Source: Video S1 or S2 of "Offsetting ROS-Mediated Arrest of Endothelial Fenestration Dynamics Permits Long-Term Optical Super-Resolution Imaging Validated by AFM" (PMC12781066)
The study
The authors work on live primary liver sinusoidal endothelial cells from wild-type male C57BL/6 mice. These cells carry fenestrations, transcellular pores about 50–350 nm wide. The authors test how fluorescence imaging conditions affect them.

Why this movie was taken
Atomic force microscopy (AFM) needs no label, so effects of dye and light can be examined separately. Cells at 37 °C were scanned in imaging medium, then with the membrane dye BioTracker 555, after dye washout, and after fluorescence-lamp illumination. The antioxidant N-acetylcysteine (NAC, 1 mg/mL) was present throughout. Left panel: topography, brighter is higher; the height scale differs between frames (2.7 µm in the first, 1.79 µm in the last). Right panel: stiffness contrast, bright is stiff substrate, dark is softer cell. Small-area scans, about every 2 min, are interleaved with large-area scans of about 8 min, so field and magnification may change. Clock in minutes, 0 to 118 in the frames seen; scale bar 10 µm in the last frame.

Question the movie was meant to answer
How do the fenestrations and the cells behave over time under each condition?

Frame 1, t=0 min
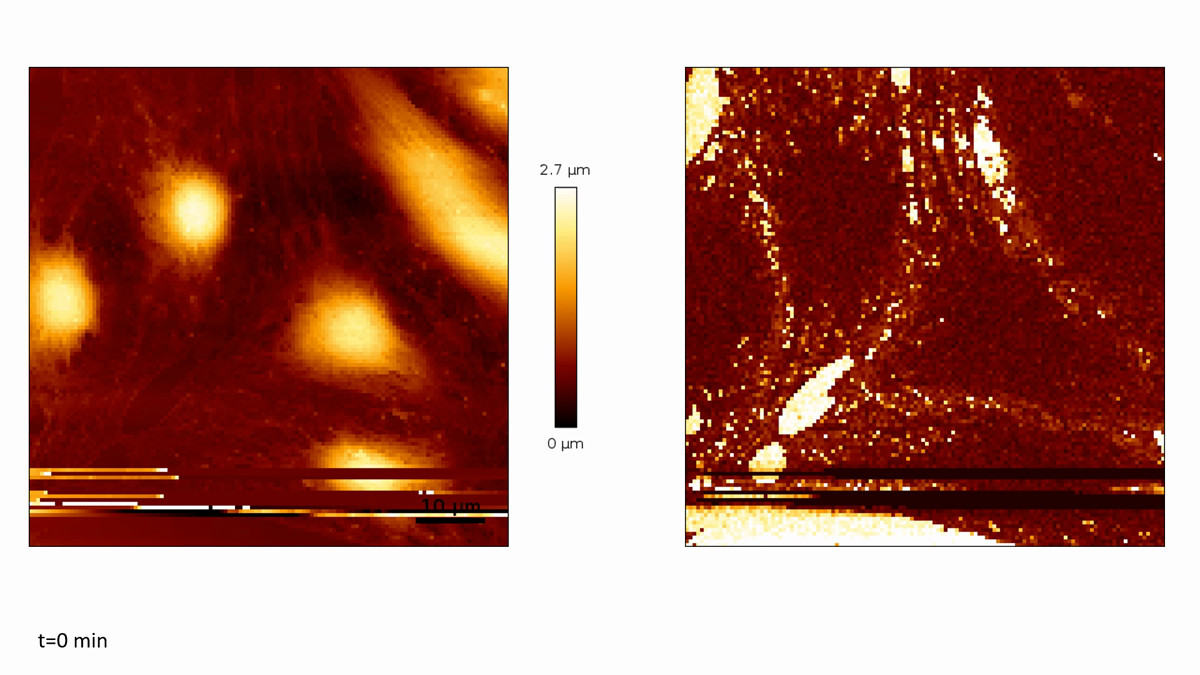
Liver sinusoidal endothelial cells line the liver's capillaries as a very thin sheet, and their fenestrations let plasma and small lipoprotein particles reach hepatocytes while holding back blood cells. From other work, these pores cluster in sieve plates, are framed by actin and spectrin, and open, close and resize over minutes. That makes them plausible targets for membrane dye and for light-generated oxidants, which NAC should partly scavenge. The experiment asks whether dye, washout and illumination each disturb pores or whole cells.

At this point, presumably the dye-free baseline, the cells are well spread and nearly confluent. The nuclear regions rise as rounded mounds above broad, flat cytoplasm, where faint parallel ridges are probably actin bundles. A taller, elongated body near one corner may be a less spread cell or another cell type. The soft cytoplasm forms continuous territories, interrupted by a few stiff patches of bare substrate between cells. Stiff specks line the thin cell margins, where the tip feels substrate through pores, small gaps or very thin lamellae. Each pixel spans over half a micrometre, so single fenestrations cannot be resolved or counted here. The broken horizontal bands are scanning faults, not cell damage.

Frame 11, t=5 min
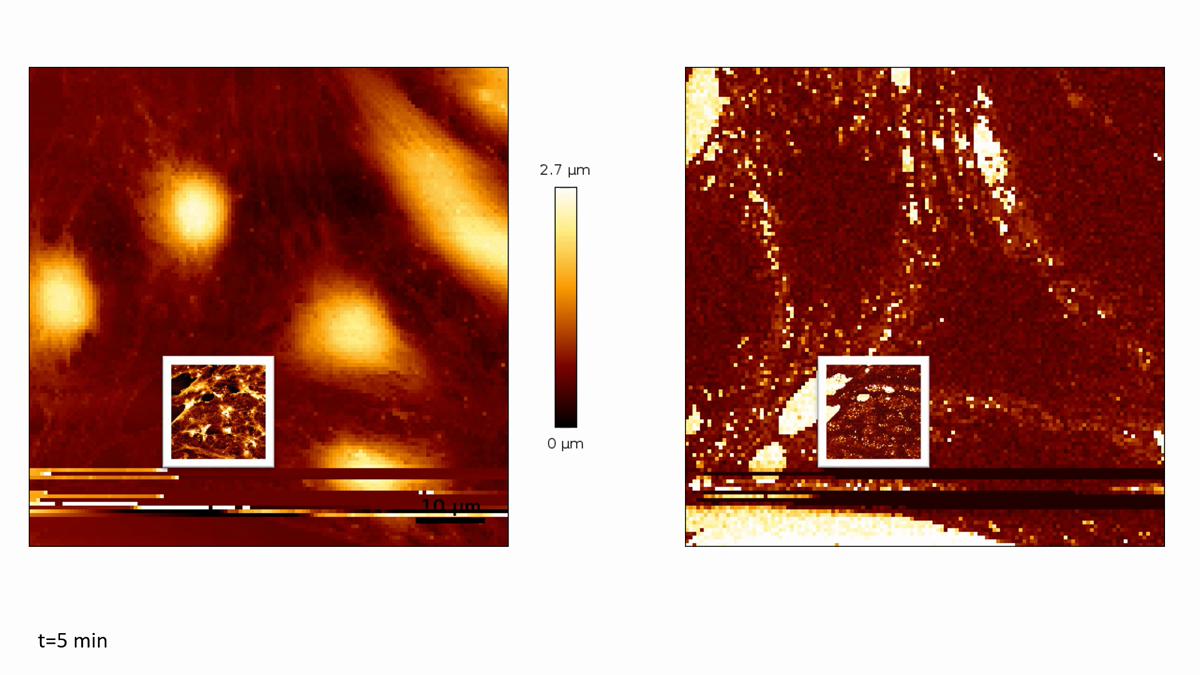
The thin cytoplasm beside the bare gap now proves to be a perforated sheet carried on a raised meshwork. A small scan, about 14 µm across, has been laid over the unchanged large one, so the interval says nothing about whole-cell movement. In it, branching ridges, probably actin bundles and thicker cytoplasmic arms, meet at taller nodes and enclose low, finely textured patches. Stiffness contrast shows those patches peppered with tiny stiff points, separated by softer strips. That is what sieve plates should look like, with the tip meeting substrate through clustered fenestrations between unperforated struts, and it strengthens the pore reading of the earlier specks.

Toward the gap lie several smooth-edged openings, some 1–2 µm wide, deep and stiff. They are far larger than fenestrations and are probably larger gaps in the sheet, either fused pores or incomplete spreading. With only one detailed scan so far, pore opening or closing cannot yet be judged.

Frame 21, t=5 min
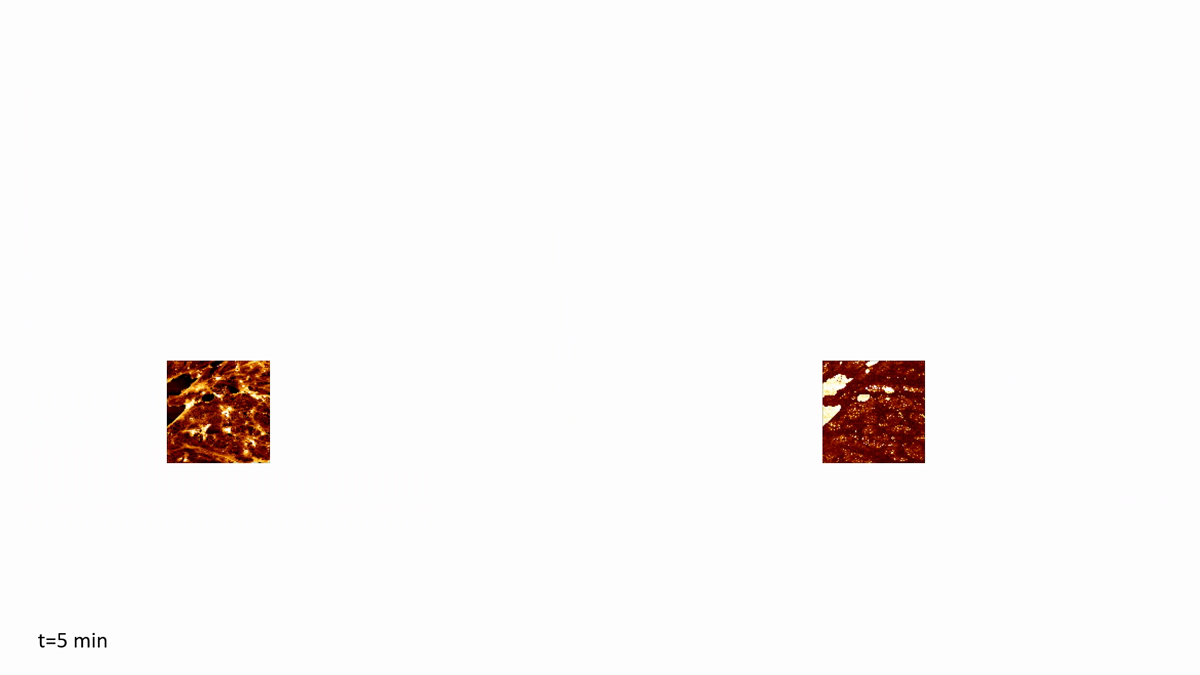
The cells did not visibly change: the clock still reads 5 min, and the sieve-plate region shows the same gaps, ridges and clusters of stiff points as before. The surrounding large scan has simply been removed from view, so its absence does not mean the neighbouring cells retracted or detached.

This remains the starting reference for the sheet. Many of the stiff points sit in patches roughly a micrometre across, separated by soft struts, and the few larger openings near the cell's edge have smooth, intact rims. Later small scans of this same patch can show whether individual pores open, close or move, and whether the large openings grow, shrink or seal. The faintest points probably mark pores close to the limit of what the tip can sample, so one of them disappearing in a later scan would not by itself prove that a fenestration closed.

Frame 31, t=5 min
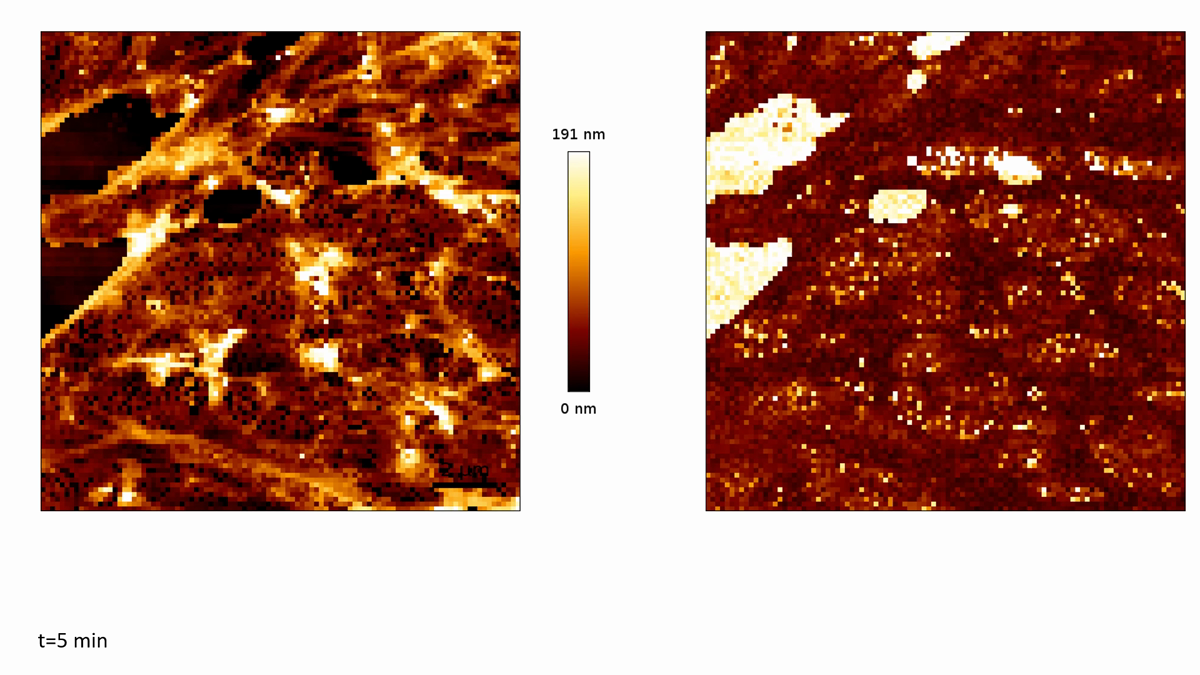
The cells have had no time to change: this is the 5-minute scan again, enlarged and given its own height scale, so it deepens the baseline rather than adding an event. The sheet between the ridges is remarkably thin, very roughly 50–100 nm high on a scale that tops out at 191 nm. That leaves little more than two membranes and a sliver of cytoplasm, which fits sieve plates. The branching nodes reach the top of the scale, so the cell probably concentrates cytoskeleton and organelles in these arms, which support the perforated floor.

Individual pits now show as one or two pixels in height, many with stiff points in the same patches. Each pixel covers nearly 0.2 µm, about a pore's width, so clusters can be followed but diameters cannot be measured. A tight row of stiff points runs up to one of the large openings, perhaps where pores have merged, though a single scan cannot show merging.

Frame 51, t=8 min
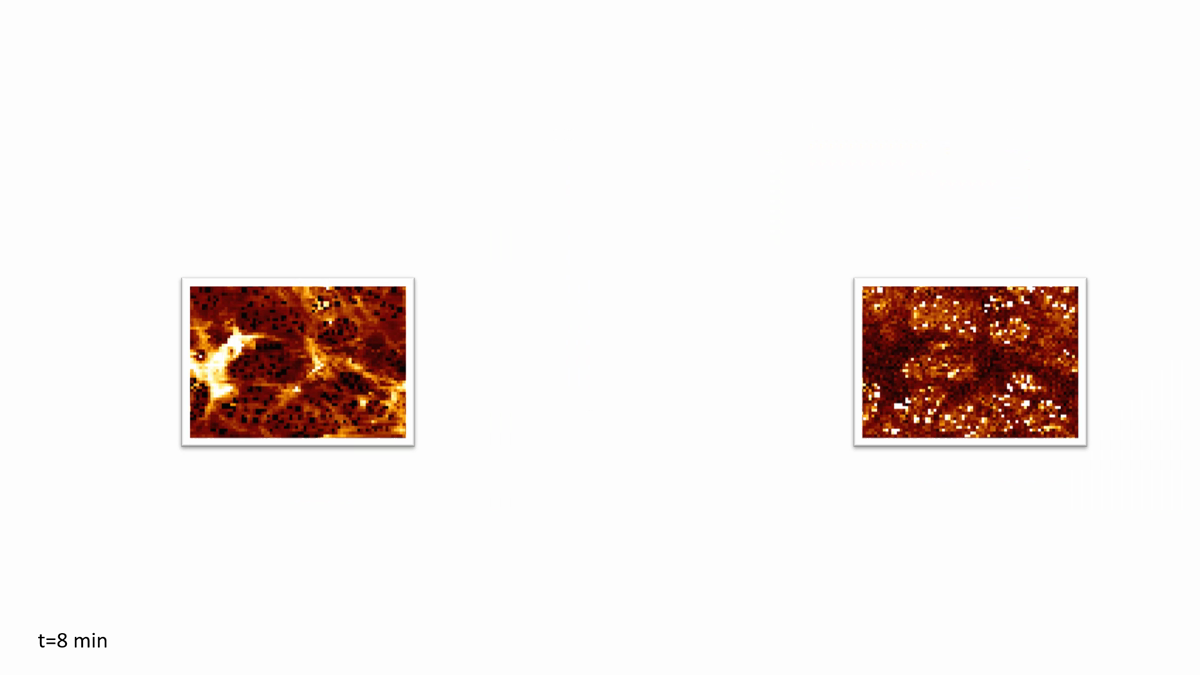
The cell's supporting framework appears to have been rearranged within about 3 minutes, while the perforated sheet between its arms stays intact. This smaller scan, about 7 by 5 µm, revisits part of the same sieve-plate region. The large node on one side persists and looks broader. Its neighbour, a compact tall mound at 5 min, is now a slimmer, lower Y-shaped junction of fine struts. Actin remodelling or organelles and vesicles moving out along the arms could explain this; finer sampling and an unstated height scale exaggerate or mask some of it, though both nodes share this scan.

Between the struts, the sieve plates resolve into fields of separate pits, with the densest stiff points in the same territories and softer bands between them. The oval field between the two nodes now shows many pits where few were distinct before, but sampling is now roughly twice as fine, so this cannot be read as new pores opening. It does set a better reference for later scans.

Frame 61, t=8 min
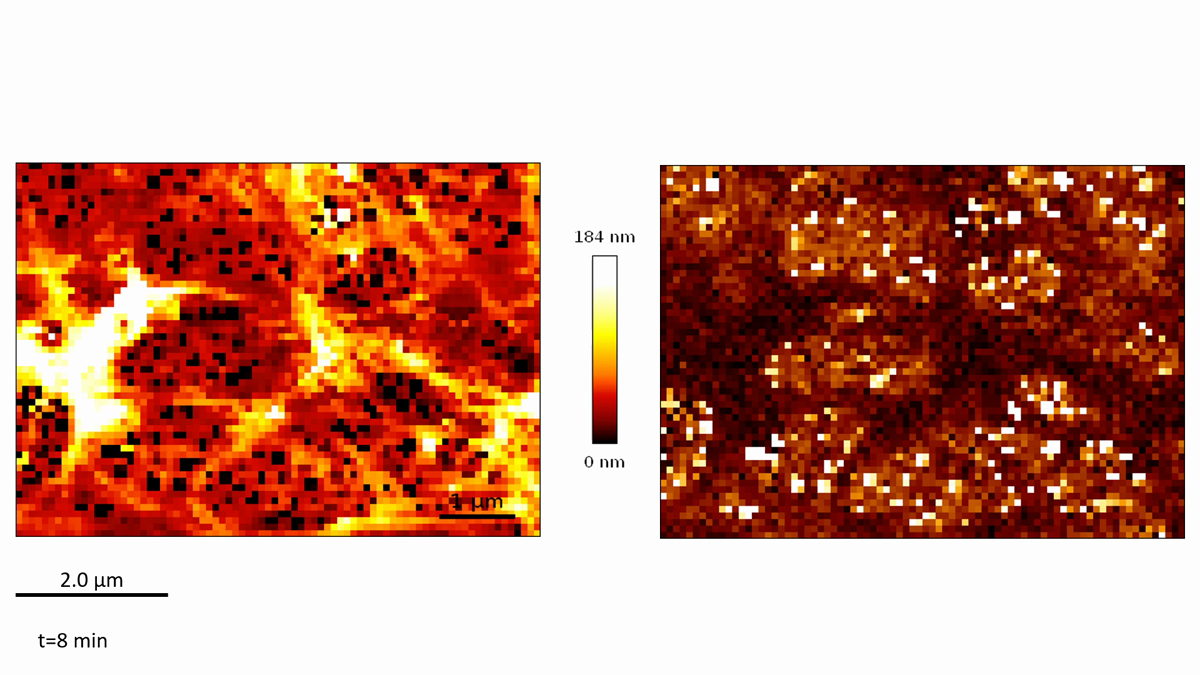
The cells have had no time to change: this is the 8-minute scan enlarged, but its scales sharpen the earlier reading. Its height range, 184 nm, almost matches the 191 nm at 5 min, so display scaling does not explain why one node became a slim Y-shaped junction. Real remodelling of that arm is now more likely, though finer sampling still contributes.

The sieve-plate floor lies very roughly 50–80 nm high, with pits dropping close to zero. Most are about 0.1–0.2 µm across, as expected of fenestrations but too coarse to measure. The oval field between the nodes has many deep pits yet few fully stiff points, unlike the plates below it. Its pores may be narrower or partly closed, so the tip touches soft rims; a side-to-side row of pits there could be adjoining pores or a scan-line effect.

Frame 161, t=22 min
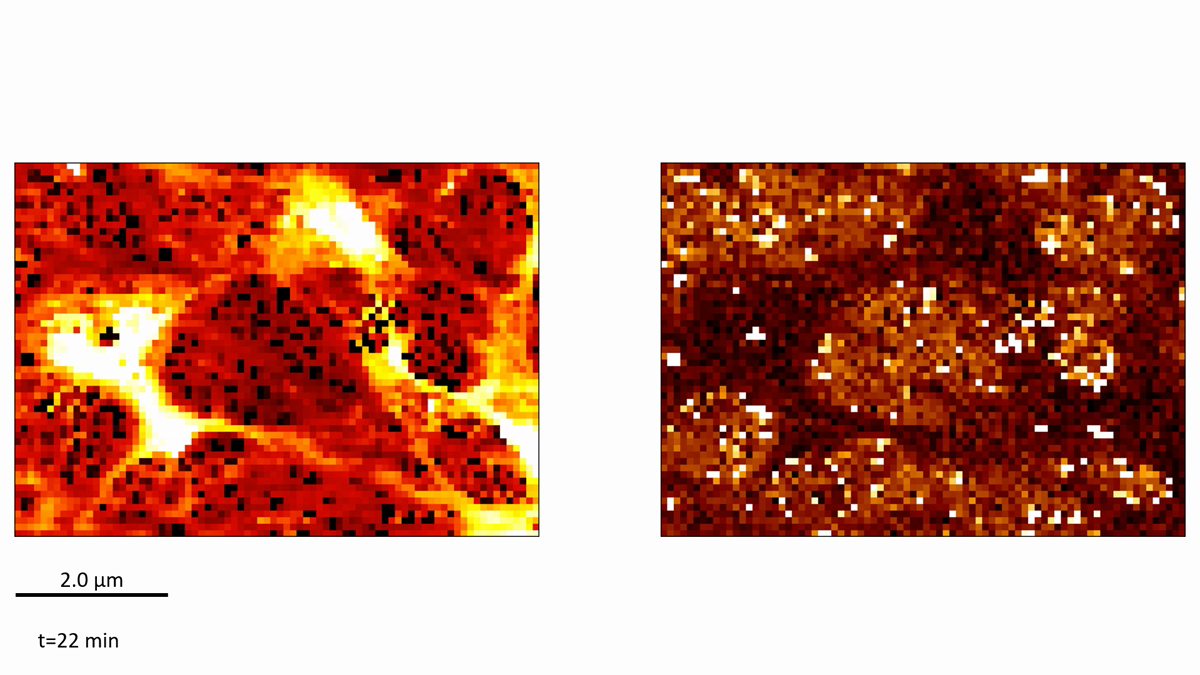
The cell is rebuilding the framework between its sieve plates while the sheet stays perforated. Over 14 minutes the central Y-shaped junction thickens along one arm, tightens into a compact peak near 15 min, then loses its place as height moves toward the arm on its far side by 16–19 min. A tall mound enters from the edge of the field.

The broad plate now between the arms, about 2.7 µm across, is probably not the earlier oval field. It seems to be the neighbouring plate, which moved in and widened as the oval one narrowed against the large node and became untraceable. Its pits match a patch of moderately stiff points, so it remains fenestrated.

A small knot of mixed high and low spots travels roughly 1.5 µm. The large node moves less and in another direction, so drift alone cannot explain this. Actomyosin remodelling probably drags plates along, but individual pores cannot be followed between scans. With no sign of treatment, this is presumably baseline behaviour.

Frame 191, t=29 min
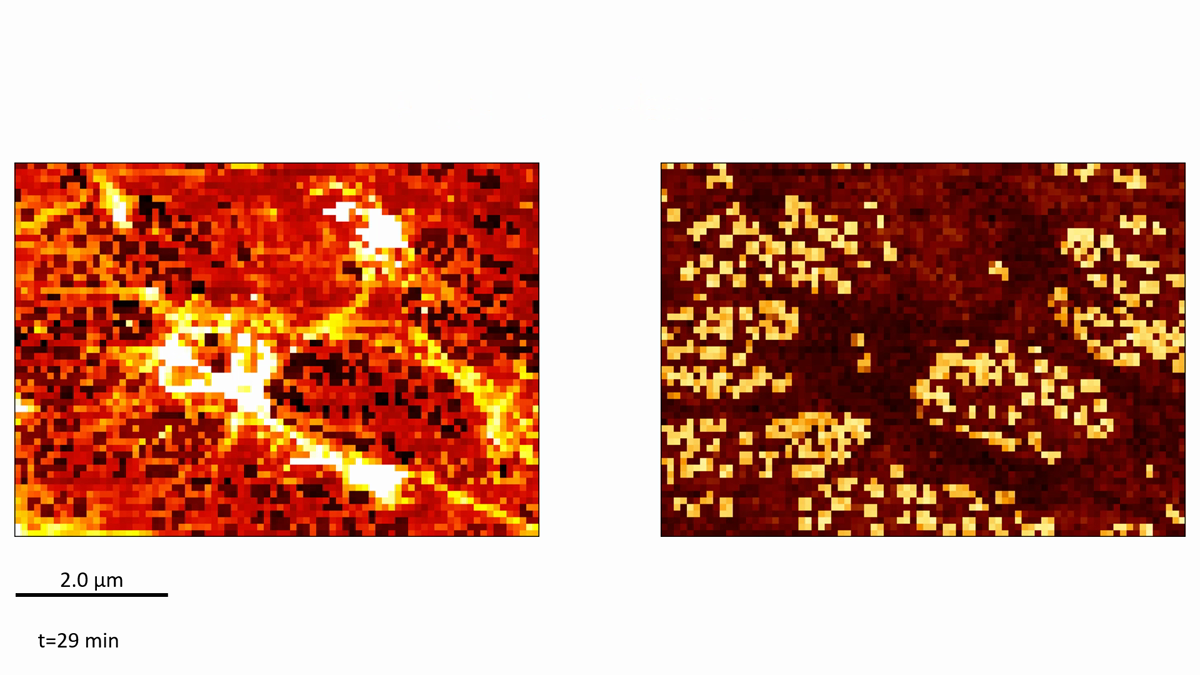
About six minutes after BioTracker 555 was added (announced at 23 min), the cell still carries its sieve plates, and their pores register far more clearly. Moderately stiff haze with scattered points has become crowded, discrete stiff spots, many about two pixels or 0.15–0.2 µm across, grouped in plates between soft struts. The dye, which inserts into membrane, may have widened pores or reopened narrow ones. But the contrast changes abruptly in every plate at once, and no scan falls between 23 and 29 min, so a changed tip, contact force or stiffness scale could also reveal pores already present.

The framework keeps remodelling. The large node now sits against what is probably the same central plate, which is flatter and has most stiff spots around a softer centre. The node's lower arm has thickened into a tall ridge. Node and mound shifted by different amounts, so drift alone does not explain this, and similar baseline remodelling means the dye need not either. No large gaps or retraction appear in this field.

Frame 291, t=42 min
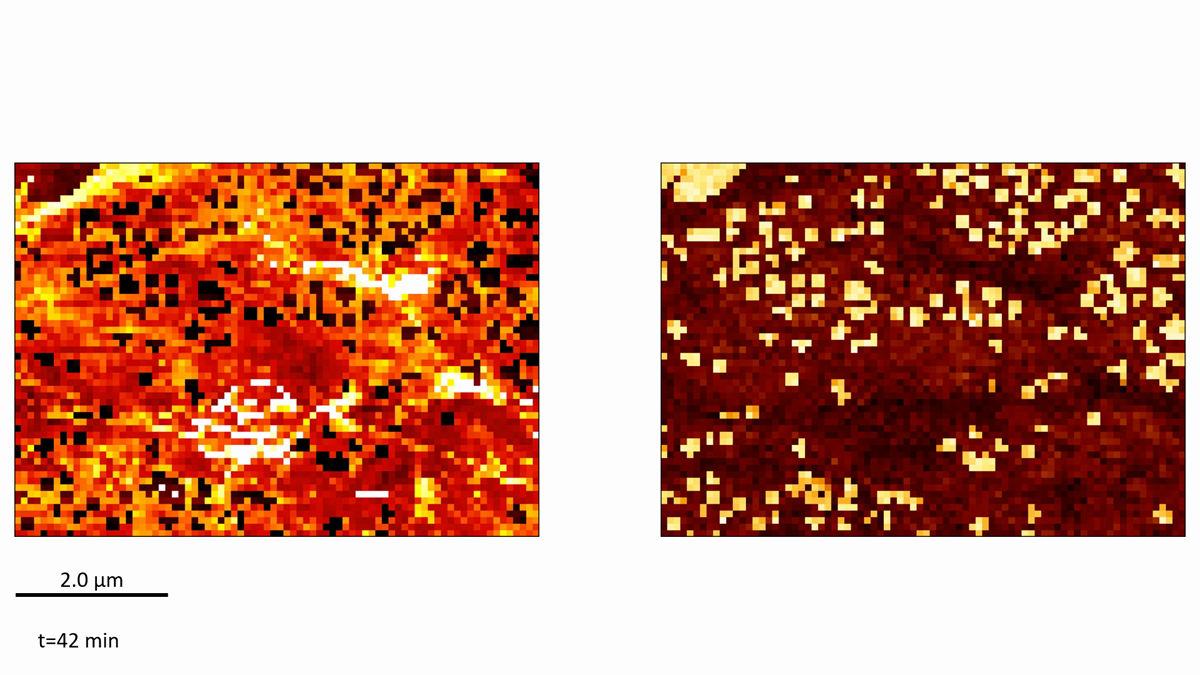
The cell is redistributing its fenestrations during presumed dye exposure, losing more from older plates than it gains elsewhere. The central plate thins from 33 min to a few stiff spots by 42 min, and plates beside the large node also become sparser. Meanwhile, the nearly unperforated sheet between node and mound gains scattered spots, then clusters matched by deep pits. Overall, stiff points cover about 16% of the sheet by 42 min, down from about 20% at 29 min. These opposite local changes fit pore closure and formation better than a uniform tip change, though plate movement may contribute.

Node and mound shift together by roughly 0.8 µm, so drift probably brings the corner gap into view and carries some lower plates out. A second gap, about 0.9 µm across, is open at 36–38 min but replaced by pore-like spots at 40 min while the corner gap remains, suggesting the sheet repaired or reshaped it. The node flattens into a streaky mesh by 42 min, perhaps through actin remodelling, although streaks also suggest unstable tip contact. Without an undyed parallel, dye cannot be assigned as the cause.

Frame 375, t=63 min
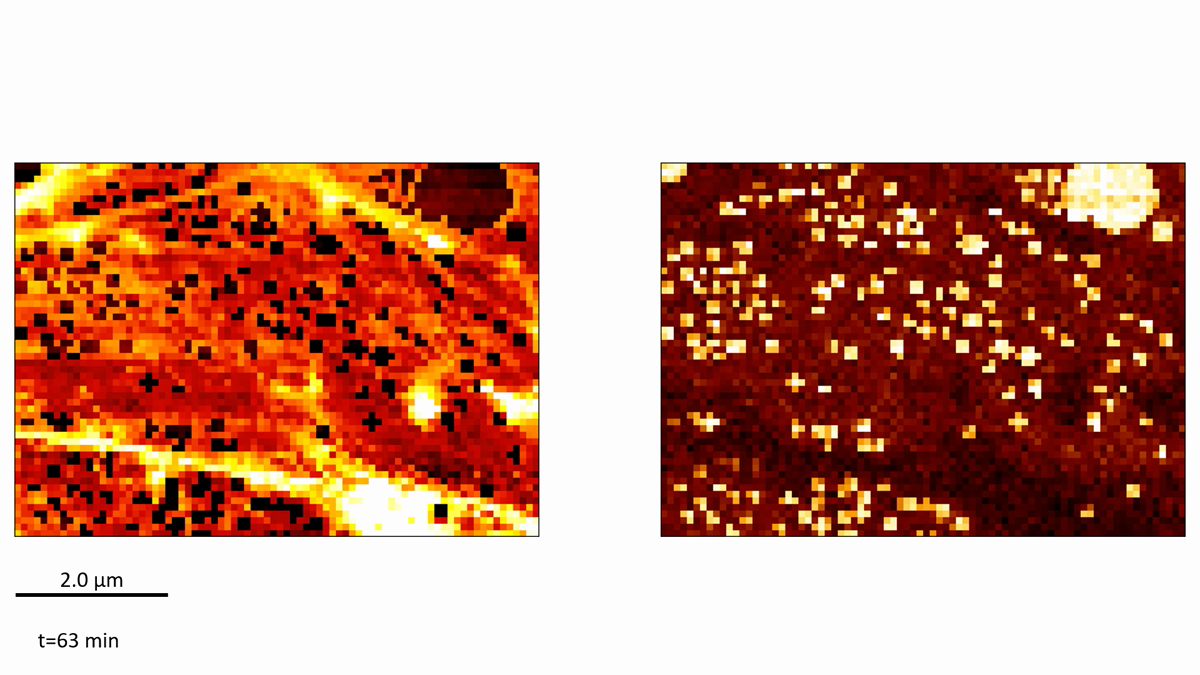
The cell keeps its fenestrated sheet through the rest of the dye period and after the rinse announced at 53 min, while its framework keeps moving. Pores stay numerous but spread from tight plates into a looser scatter by 50–53 min. By 60–63 min the stiff points are about a third smaller than at 49 min, whereas the pits in height shrink much less, so pores may have narrowed slightly and tip contact may also have changed.

The large node is solid again by 49 min, so its flattening at 42 min was brief or partly a tip fault. A small tall body, perhaps a vesicle cluster or actin knot, closes on this node from about 2.4 µm at 50 min to 1.6 µm at 60 min and 1.4 µm at 63 min, which shared drift cannot explain. A long, straight ridge, probably a tensed actin bundle, now runs from the node.

A smooth gap more than a micrometre wide lies in view by 63 min, bordered by crowded pores. Pores may have merged there, but its rim already shows at the edge of the field at 60 min, in a scan that follows a seven-minute break and a field shift of over 1 µm, and it then moves further in. It may have existed outside the field before the rinse, so rinsing cannot be blamed.

